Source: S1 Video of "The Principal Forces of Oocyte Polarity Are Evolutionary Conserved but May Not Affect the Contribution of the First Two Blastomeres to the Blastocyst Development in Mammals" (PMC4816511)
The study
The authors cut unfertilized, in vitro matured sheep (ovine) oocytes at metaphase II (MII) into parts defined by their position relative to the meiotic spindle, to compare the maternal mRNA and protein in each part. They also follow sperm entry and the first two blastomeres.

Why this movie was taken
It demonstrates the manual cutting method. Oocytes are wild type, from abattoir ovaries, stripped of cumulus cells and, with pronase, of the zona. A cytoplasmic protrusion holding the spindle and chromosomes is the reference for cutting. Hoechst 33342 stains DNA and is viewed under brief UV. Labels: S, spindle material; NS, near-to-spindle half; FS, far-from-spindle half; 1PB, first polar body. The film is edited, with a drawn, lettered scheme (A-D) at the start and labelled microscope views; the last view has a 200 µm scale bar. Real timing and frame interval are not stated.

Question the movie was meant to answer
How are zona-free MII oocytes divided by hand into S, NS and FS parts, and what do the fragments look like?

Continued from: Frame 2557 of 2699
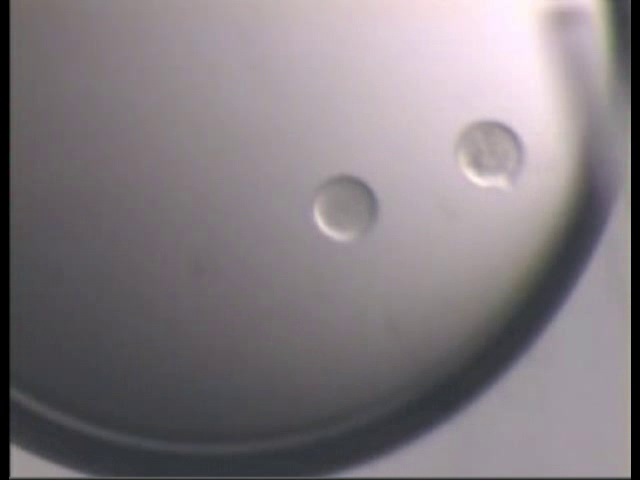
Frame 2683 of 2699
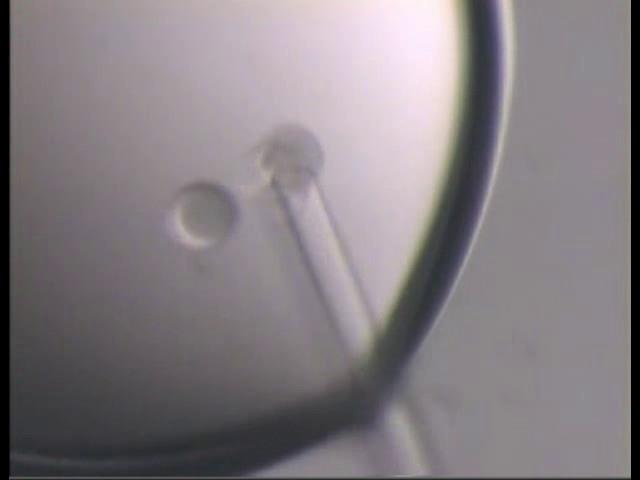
The fifth NS+S half is turned until its protrusion faces the narrow tube and is then seated on the mouth, but S has not visibly come away. The tube sweeps against the fragment, which shifts toward its FS-like partner and rolls so that the protrusion swings round. The knob turns with the body, as expected of a structure anchored in the cortex and not a loose polar body alongside.

The protrusion looks longer and more pointed before the tube mouth reaches it. It may simply be seen in profile now, although the sweeping contact could have drawn it out. The fragment's interior stays patchier than its smooth partner's after the roll, with a dark patch now on the side away from the protrusion, so viewing angle alone is a weaker explanation. Uneven organelles are possible in this egg, but the earlier pairs did not all show the same contrast.

At the end the body is still round over the mouth, with the protrusion presumably inside. The faint wisps beside it coincide with doubled tube edges, so motion or frame blending explains them better than leaking cytoplasm. No Hoechst signal locates the chromosomes.

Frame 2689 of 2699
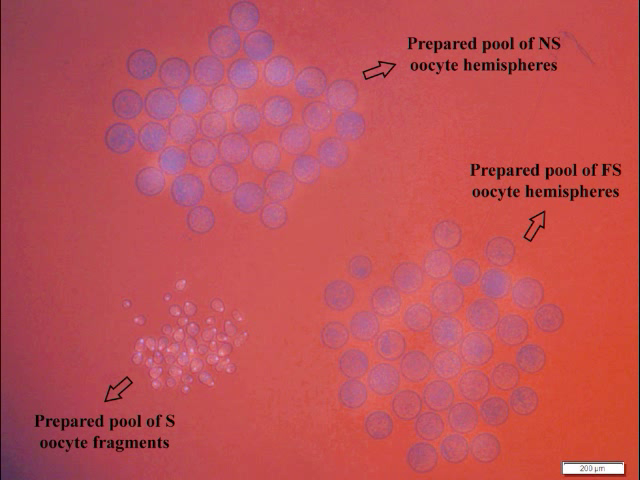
Dozens of separated egg parts hold together as closed bodies, so resealing is repeatable and does not depend on keeping the spindle: the labelled NS and FS halves are nearly all round and granular. By the scale bar both are mostly about 95-110 µm wide, as expected of halves of an oocyte of roughly 120-140 µm, though a few are clearly smaller, so some cuts were uneven. S fragments are mostly about 30-45 µm, near 5% of a half's volume, which agrees with the single fragments seen earlier.

Most S fragments carry a small bright spot, and the halves show none. It is probably Hoechst-stained chromosomes, the first DNA evidence that the protrusion held them. Many S pieces are oval or pear-shaped, and in these the spot often lies at the narrow end or against the edge. This fits the nubs on the single fragments: the chromosomes probably stay at the tip of the old protrusion, and the rounder part is cytoplasm that came along.

The fifth NS+S half was last seen carried on the tube, blurred, its S removal unseen. These pools cannot be traced to it, and they show separation, not where mRNA or protein lies.

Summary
The sheep MII oocyte is a large, arrested cell whose chromosomes lie at one side, giving it an axis that survives zona removal. A soft, probably actomyosin-supported cortex lets it be drawn into a tube, parted and rounded again. Real time is not stated, so I use frame numbers.

After the drawn plan (frames 1-13), six zona-free oocytes, one per drop, were turned so that the presumed spindle protrusion faced the tube, and each gave two pieces (by about 106, 276, 616, 806, 996 and 1331). A second step used a narrower tube on the protrusion of the spindle-bearing half. Four of five halves gave a small S piece (about 1491, 1796, 2161 and 2421), and NS came back into view, rounded, each time. The fifth half was seated on the tube by 2683, but its S removal was not seen. The final pools (2689) held NS and FS parts mostly 95-110 µm wide and S parts mostly 30-45 µm. I never saw a membrane part or close, so resealing is inferred from intact fragments.

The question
The movie answers this mostly: the sequence and final appearance are clear, but the instant of cutting is not. The tube takes the protrusion side and leaves the far dome outside (86, 256, 596, 1321). It then leaves the drop, one piece remains (96, 266, 601, 986, 1326), and the tube returns with the other, caught at its mouth at 101, 271 and 1331. FS is thus the piece left and NS+S the piece carried. The second cut repeats this: NS is left and S is carried back (1486-1491). In a closely related bovine protocol the cut is made by pulling the loaded pipette from the medium into the covering oil (PMC5570413), and the order seen here fits that better than suction alone. Frame 2689 best shows the products: round, granular NS and FS halves, some uneven in size, and small round to pear-shaped S pieces, most with a bright spot, probably Hoechst-stained chromosomes. It does not show molecular polarity.

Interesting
1. Pieces with and without the spindle, even near 5% of a half's volume, stay closed. Wound closure may therefore be local to membrane and cortex, and crossing the drop's edge may help by pinching the membrane shut as it parts. I am fairly confident of closure, not of mechanism. Test: film cuts at the drop edge with a membrane-impermeant dye and calcium and actin reporters, with low calcium or an actin inhibitor.

2. Protrusions stay knobbed or stalked without a touching tube (1646, 2061, 2281, 2391), and in pear-shaped S pieces the bright spot often lies at the narrow end. The chromosomes may sit under a stiff or contracted cortex with a constricted neck. Confidence is moderate, since earlier handling could have shaped it, and in cattle and pig such protrusions are induced with demecolcine (PMC5570413, PMC3953396). Test: image untouched oocytes, with and without the drug, with labelled actin, myosin and DNA, then measure recovery after aspiration.

3. Two features of the method could colour the mRNA and protein comparison. S pieces have roughly two to three times the surface per volume of halves, so apparent S enrichment could partly reflect extra membrane and cortex. If demecolcine was used here, it could also spread spindle-bound proteins: in pig oocytes it evened out cyclin B1 and MPF between the halves (PMC3953396). The geometry is fairly secure; both effects are guesses for this study. Test: compare S with equally small, spindle-free cortical pieces, normalised to volume and surface, and repeat the cuts without the drug.

